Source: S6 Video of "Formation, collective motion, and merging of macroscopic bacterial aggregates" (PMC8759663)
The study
The authors mix the bacterium Enterobacter cloacae (strain Ecc1, a wild isolate) evenly into soft M9 minimal agar with glucose, pour it into a large square culture dish, keep it at room temperature for about two days, and use image analysis and an agent-based simulation to study how cell density becomes patterned.

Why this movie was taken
It documents an image-processing step. A camera photographed the base of the dish by way of a mirror every 15 min at 1X; single cells are not resolved and there is no fluorescent marker. Frames were background-subtracted and contrast-enhanced, then segmented by machine learning (Weka). Both panels show the same zoomed-in region of the plate. Left: outlines of detected regions, blue for those kept for analysis, red for those rejected by a threshold on maximum pixel brightness. Right: the same image without outlines. Clock in hours, 0.0 to 45.5 h; scale bar 5 mm. The 'Pixel info' text is from the viewing software.

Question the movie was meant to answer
Which detected regions count as high-density bacterial aggregates at each time, and how do the detected regions behave over the course of the experiment?

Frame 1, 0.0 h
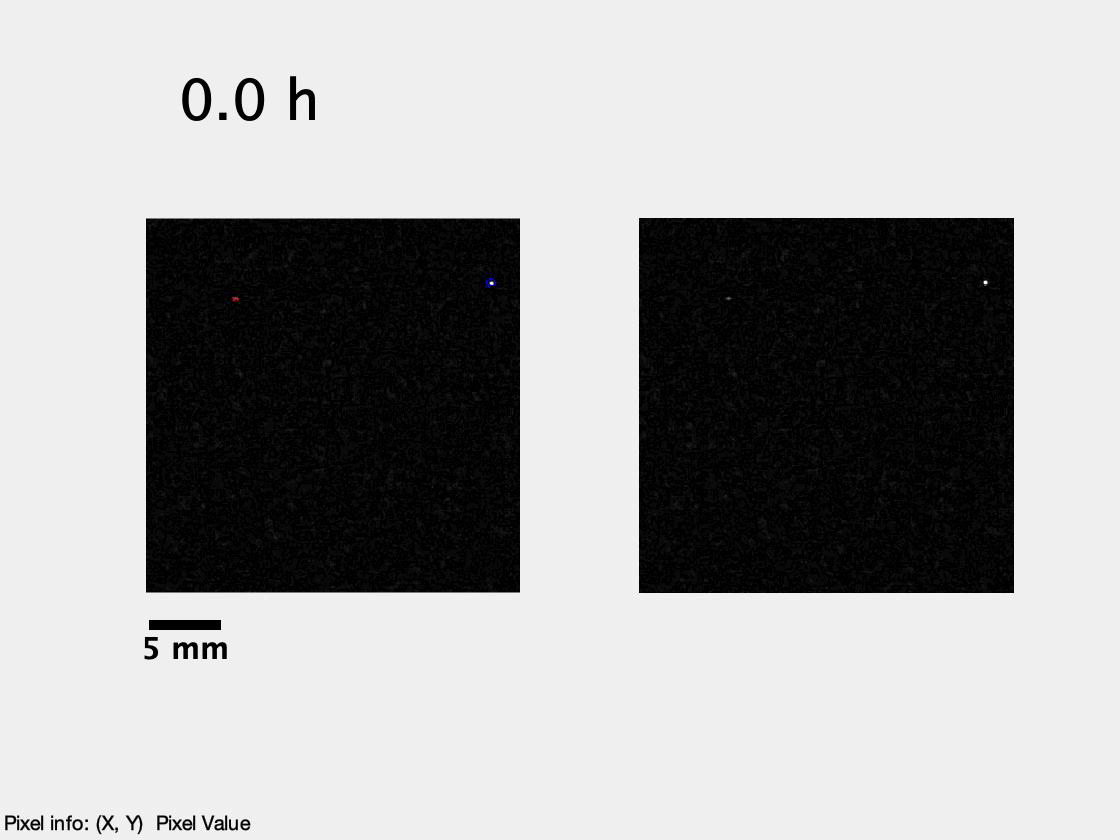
Enterobacter cloacae cells are suspended throughout a soft glucose agar, whose water-filled pores let flagellated bacteria swim while suppressing convection. E. cloacae is generally motile by flagella spread over its surface. In related enteric bacteria such as E. coli, cells alternate runs and tumbles, and chemoreceptors lengthen the runs that lead toward attractants. As glucose feeds division, cells deplete oxygen and nutrients and release metabolites. If they also secrete an attractant, a chance crowd can recruit neighbours and amplify itself; local growth from trapped cells could also make dense spots, but these should stay put and not drain their surroundings. The experiment asks whether an evenly mixed population becomes patterned, and whether its aggregates persist, move, merge or disperse. Contrast probably comes from light scattered by packed cells, so sparse cells go unseen.

At 0.0 h the population shows no density pattern: the field, roughly 26 mm wide, holds only fine background texture. Two isolated specks are detected, a bright compact one that is kept and a faint one that is rejected. Freshly mixed cells have had little time to gather, so both are probably debris, bubbles or inoculum clumps; passing the brightness threshold does not itself prove a speck is bacterial.

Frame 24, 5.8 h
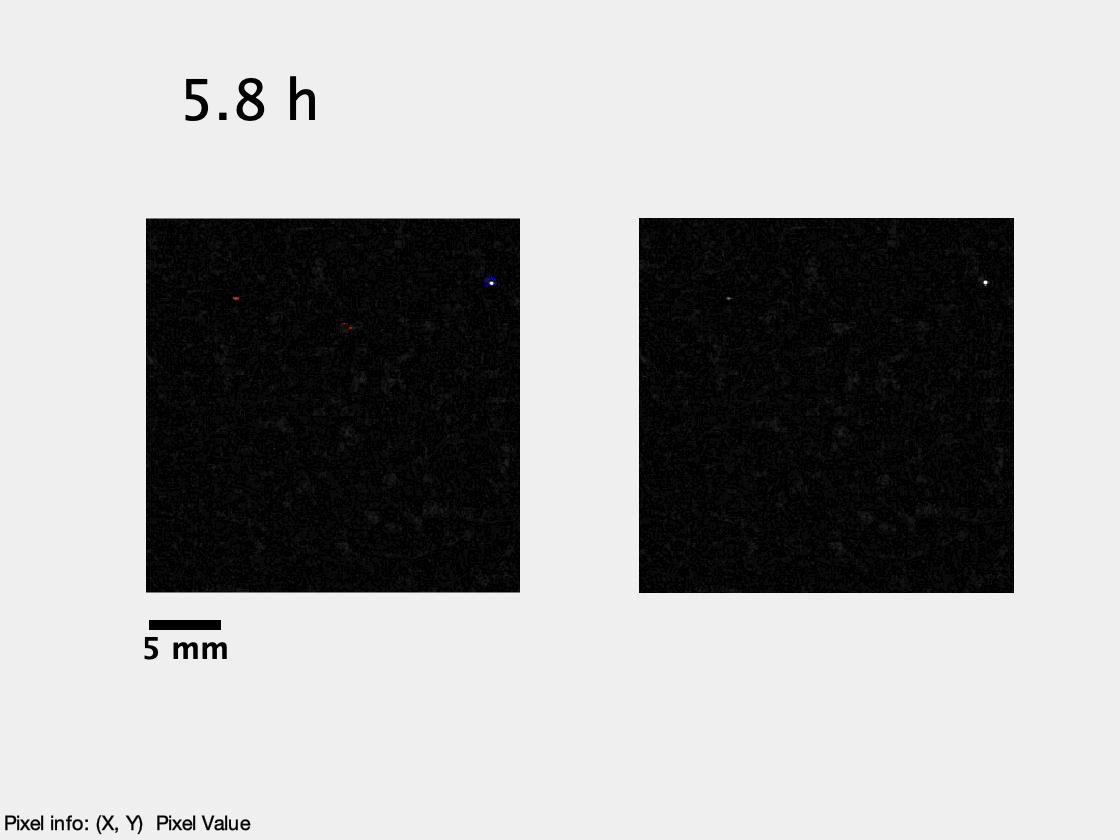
The bacterial population may be taking its first, very faint density pattern, although no crowd is yet strong enough to stand out reliably. At room temperature in minimal glucose medium, enteric bacteria typically divide only every few hours after a lag, so these cells have probably managed a few doublings at most. While density is low, any secreted attractant would be dilute, and random swimming would spread most chance crowds almost as fast as they recruit neighbours.

The two original specks neither move nor grow, which strengthens the debris or bubble reading, including for the one the brightness threshold keeps. From about 3 to 4 h the background turns slightly blotchy, and a faint new region in the upper middle is detected but rejected at 5.8 h. Many of the same places stay faintly brighter from hour to hour, beyond the fixed texture present at the start. Weak gatherings of cells therefore explain the blotches better than random background noise, though any single blotch remains uncertain.

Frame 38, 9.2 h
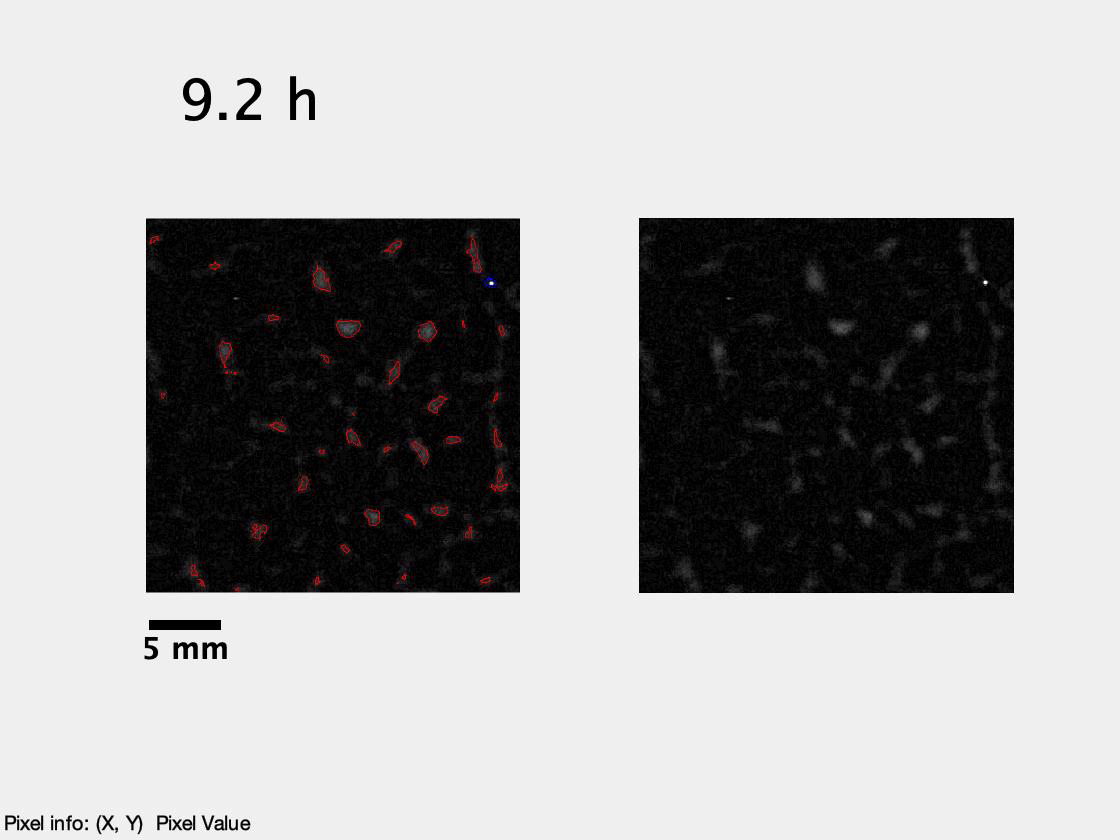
The bacterial population is now becoming patterned: cells are probably concentrating into many weak crowds at once, as expected when growth has raised the density enough for attraction to outpace random spreading. The first few patches are outlined repeatedly from about 6 to 7 h, then more appear across the field until nearly forty are detected at 9.2 h. They range from about 0.5 to 1.6 mm across and lie a few millimetres apart, and they strengthen almost in place. The faint region outlined at 5.8 h is among them, and the crowds largely follow the faint blotches of the preceding hours, so the early fluctuations seem to have been amplified rather than replaced.

Swimming cells could plausibly cover such distances within hours, and the broad, often elongated patches, some joined by faint bridges, fit recruitment better than compact colonies of trapped cells. Local growth is not excluded, because neither swimming nor depletion between patches is resolved. Every new patch still fails the brightness threshold, so these are incipient aggregates; the only region kept is the unchanged speck.

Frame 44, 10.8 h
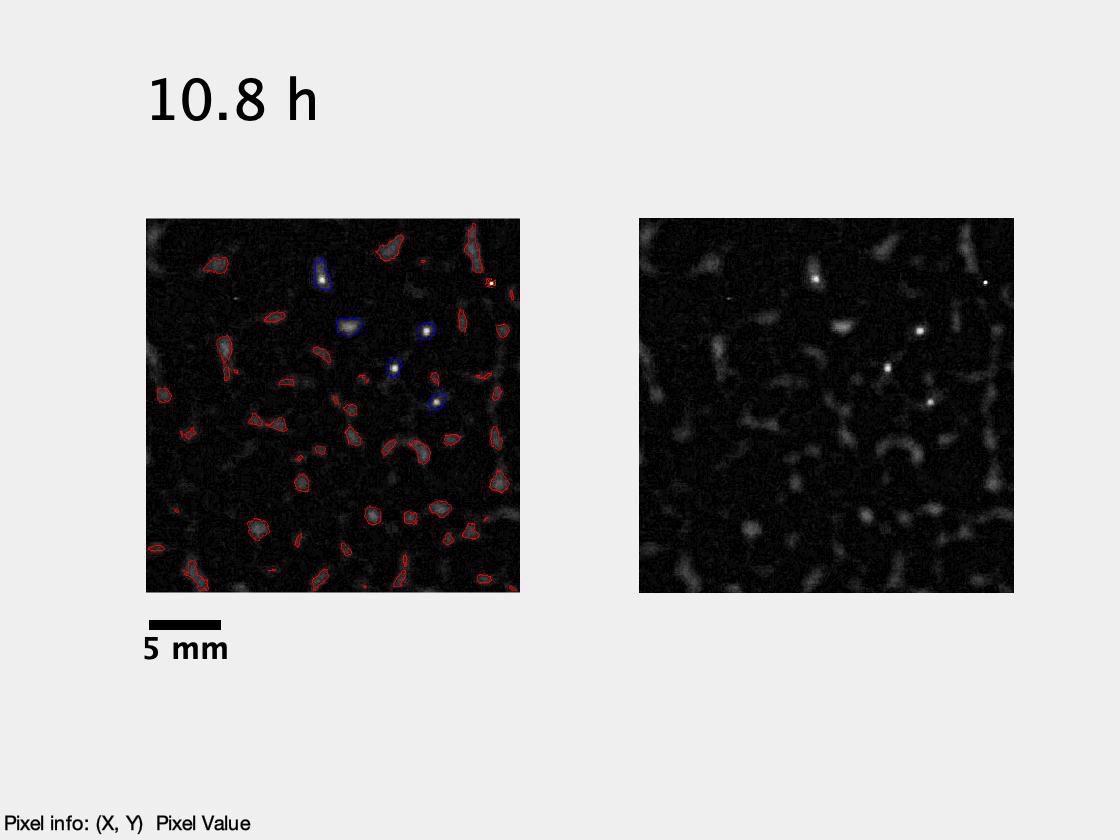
Bacteria in the strongest crowds are collapsing inward, which is what self-reinforcing attraction predicts: as density rises, cells release attractant faster than it diffuses away, the gradient steepens, and more neighbours swim in. One patch gains a bright core at about 10.0 h, its neighbour follows by 10.2 h, and two more have cores by 10.5 h. These cores are about half a millimetre wide and sharpen within 15 to 30 minutes, probably faster than doubling allows. In the first two patches the core nearly doubles in scattered light within 45 minutes while the ring around it loses more than half, and the total changes little. Cells are therefore probably being redistributed inward, which argues against growth of trapped cells as the main cause, although brightness is not calibrated to cell number.

Five aggregates now pass the threshold, one bowl-shaped patch still without a sharp core. Elsewhere more weak crowds appear and broaden, so collapse is staggered, probably because local densities differ. The fixed speck becomes rejected without any obvious change, consistent with debris.

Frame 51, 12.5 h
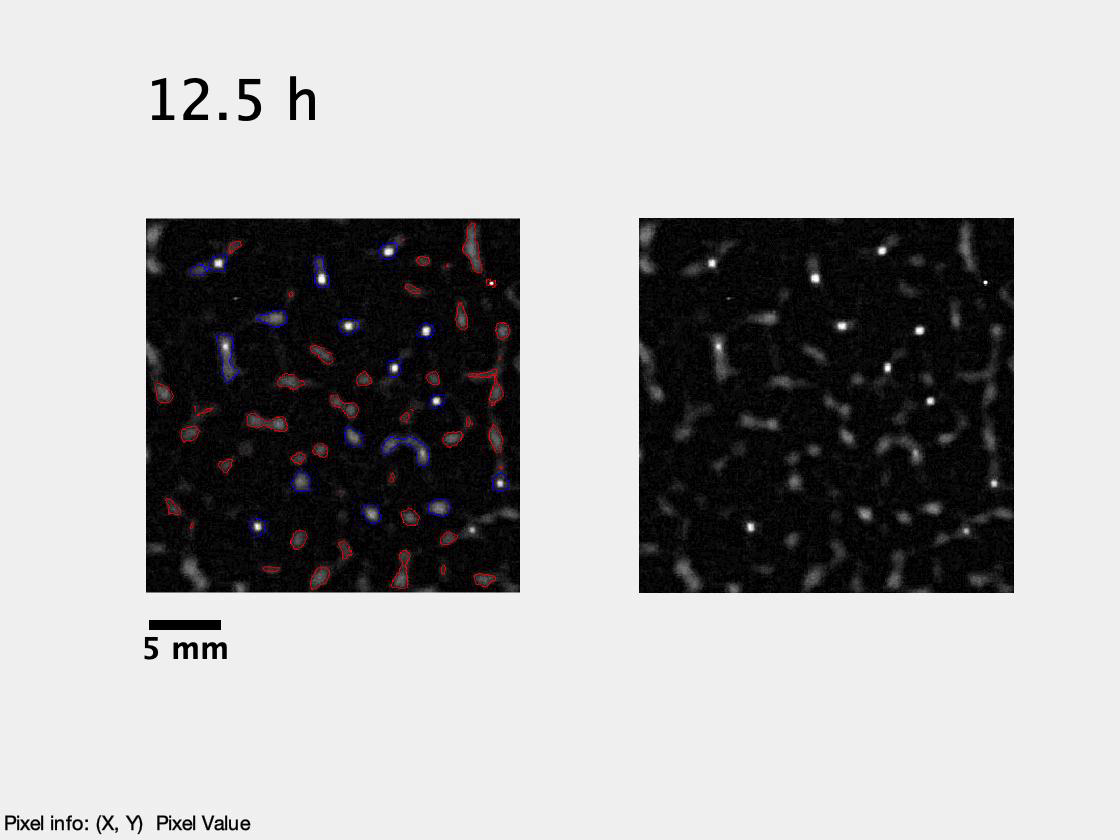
Collapse is now spreading from crowd to crowd, as expected if each reaches the critical density for self-reinforcing attraction at its own time. The bowl-shaped patch condenses into a core by 11.5 h, when a patch beyond it also has one. Two more have cores by 12.0 h, and others follow, giving about eleven. The four older cores stay put without merging, probably because each crowd draws mainly on nearby cells.

Cells probably flow inward: one rounded patch over 1 mm wide shrinks to a compact spot by 12.0 h. In elongated crowds, a core often forms off-centre and leaves a faint tail, perhaps cells still moving along the attractant gradient. Other crowds, including an arc, strengthen but have no sharp core yet.

Sixteen regions now pass the threshold, about six without a sharp core, so passing marks density rather than completed collapse. One small core has no outline, so the count also misses some, while the fixed speck flips between kept and rejected.

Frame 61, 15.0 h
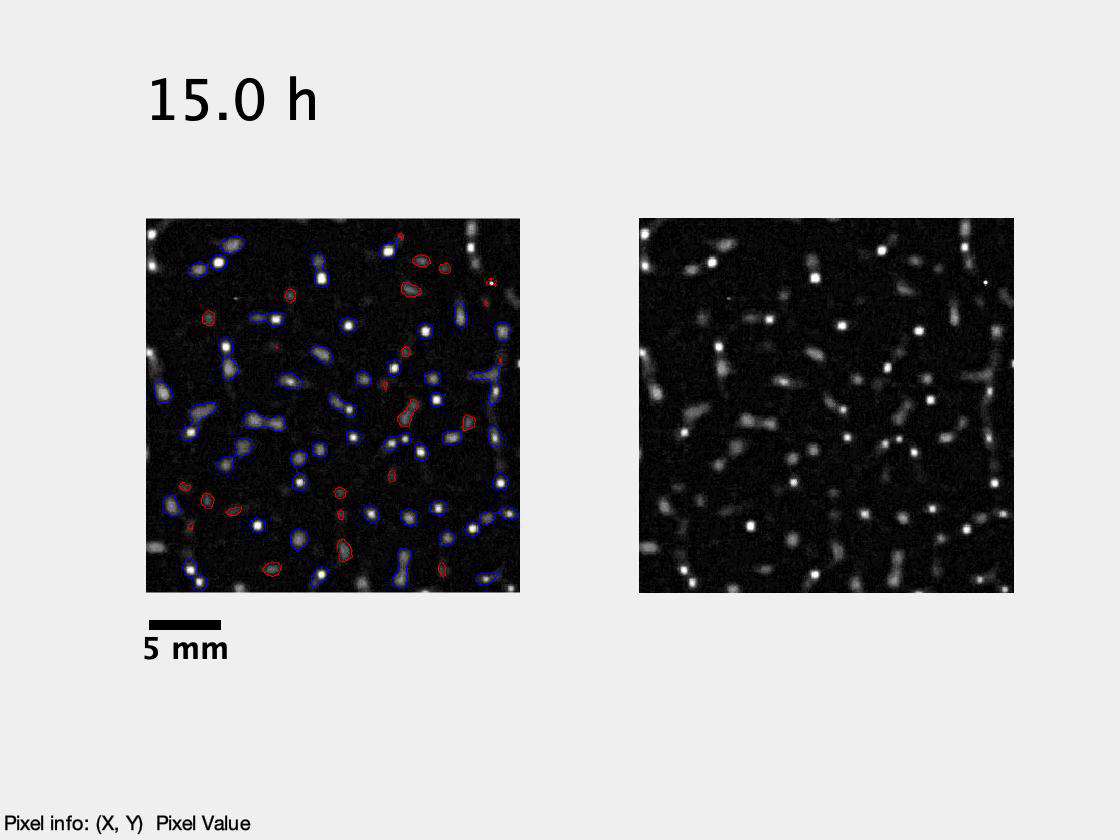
Elongated crowds are now breaking up into separate aggregates, probably because attraction acts over a short range: cells along a band swim to the nearest dense point, draining the stretches between. The arc shows this best. A core forms at one end by about 13.0 h and a second lies along it by 14.2 h; by 15.0 h three spots sit about a millimetre apart where the arc was. A long strand likewise becomes a row of beads, and another patch splits into a core and a separate fainter remnant. Fading between spots supports inward migration over local growth, though cell flow is still inferred.

Older cores stay put and do not merge. Others, such as a dumbbell-shaped crowd, remain diffuse, so collapse is still staggered. Roughly fifty regions now pass the threshold, many without sharp cores. The core I called missed at 12.5 h lay in a band reaching the field edge and is outlined once that band breaks up, so edge-touching regions are probably excluded.

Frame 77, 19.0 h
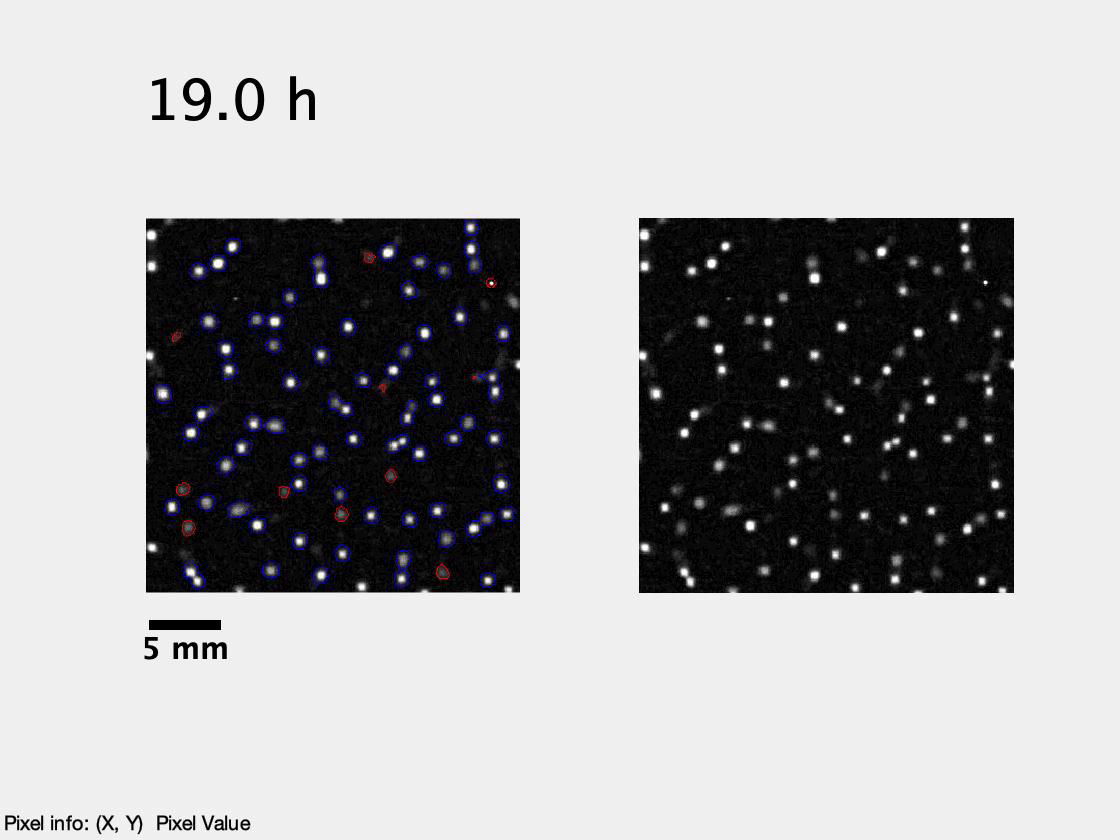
Nearly all the remaining crowds are now condensing into compact aggregates, probably because each draws its stretched-out cells to the nearest dense point. Most of this happens by about 17 h and slows afterwards, as expected once the loose cells within recruiting range have been used up.

How a crowd resolves seems to depend on its length: one about 1.7 mm long contracts to a single spot, whereas two about 2 to 2.5 mm long each split into spots roughly 1 mm apart. That fits short-range recruitment. The dumbbell-shaped crowd separates into a tight core and a still diffuse partner.

Older cores persist without merging, but the close pair left by the arc draws in from about 1.0 to 0.7 mm apart. Some other close pairs narrow by 0.1 to 0.3 mm while others hold or separate, so attraction between aggregates may already be at work, though part of this is crowds still condensing. About 70 regions now pass the threshold, including many rejected at 15 h, so those rejects were mostly aggregates still gathering cells. A few new weak patches still appear between established aggregates, so recruitment has not emptied the agar; continued growth could supply those cells.

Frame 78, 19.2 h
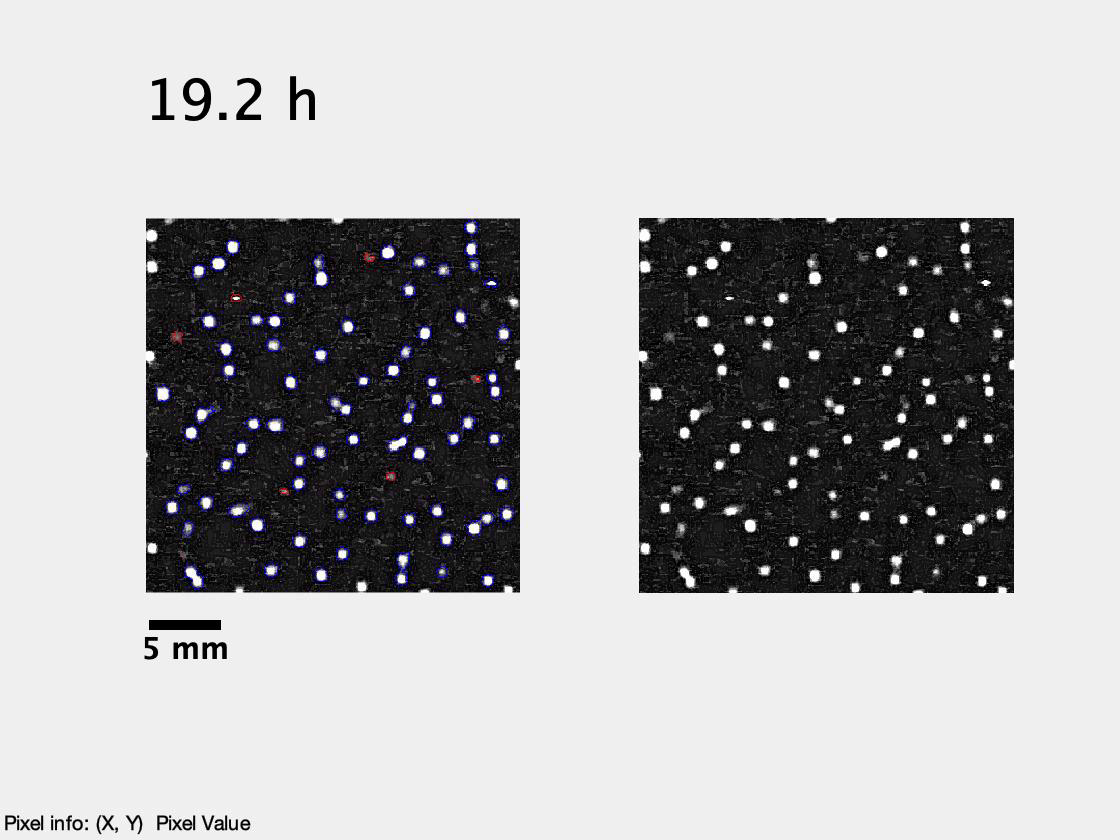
The aggregates show no clear biological change in this quarter hour: they hold their positions, and none visibly forms, disperses or moves. Nearly all of them brighten and widen at once, but the background grain and fixed specks intensify in the same step, so this is almost certainly a change in exposure or processing, not a burst of growth or recruitment. Cells dividing every few hours could not thicken every aggregate together in 15 minutes.

The close pair near the middle now seems fused, but its two centres have not moved, so the bright halos probably just overlap. A few weak crowds look more compact despite the higher contrast, including one near the lower edge. They may be continuing to condense, though the altered image makes this uncertain.

Several weak patches now pass the threshold, as does the stretched fixed speck, while a second speck is newly outlined but rejected. Counts and apparent sizes in this frame therefore cannot be compared directly with earlier ones.

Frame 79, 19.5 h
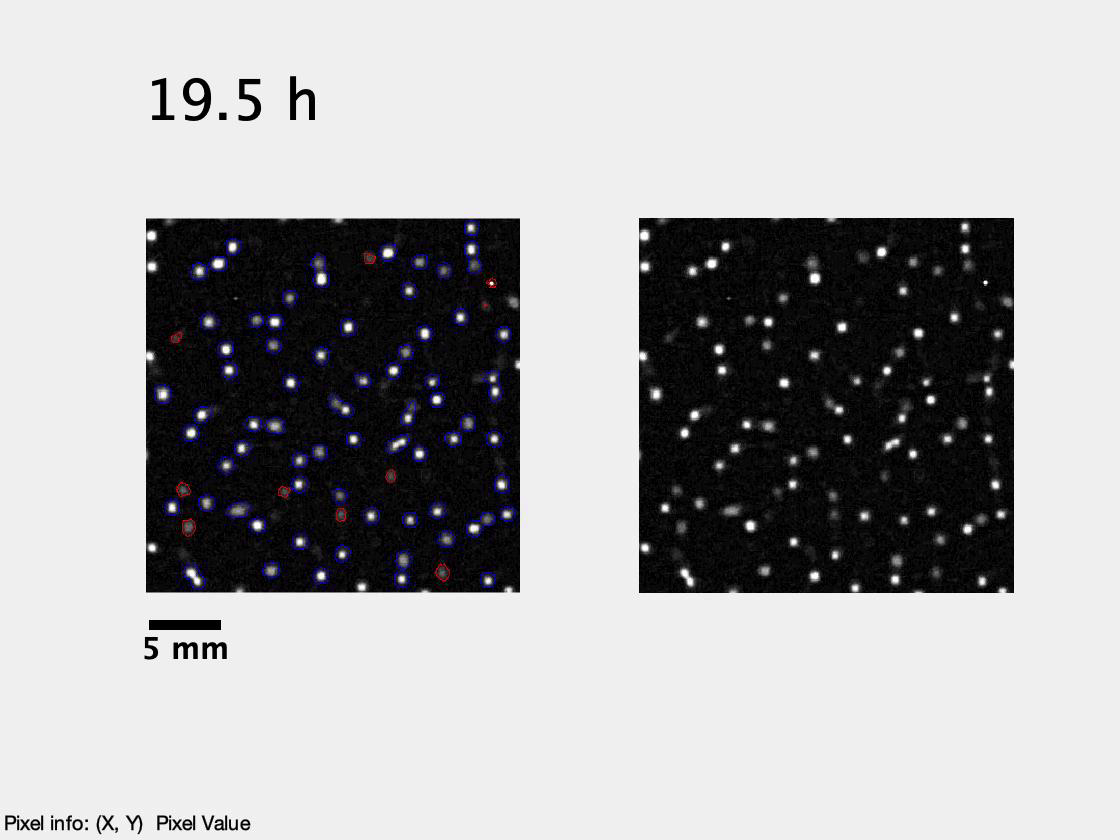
The bacterial aggregates remain essentially unchanged: the cores keep their positions and separate identities, and none clearly forms, merges or disperses. Their brightness and width fall back together, along with the background grain and the fixed specks, confirming that the 19.2 h jump was a one-frame imaging or processing effect rather than growth followed by dispersal. The apparent tightening of weak crowds at 19.2 h should therefore be discounted.

Recruitment is probably still incomplete. Tight cores coexist with diffuse crowds, faint tails and an elongated crowd in the lower left that has not condensed, so local cell densities still differ. The close pair near the middle again shows two centres joined by a bridge, which supports overlapping halos rather than fusion. Four weak patches return to rejected without moving, as does the bright speck, so these switches reflect brightness and not cell loss.

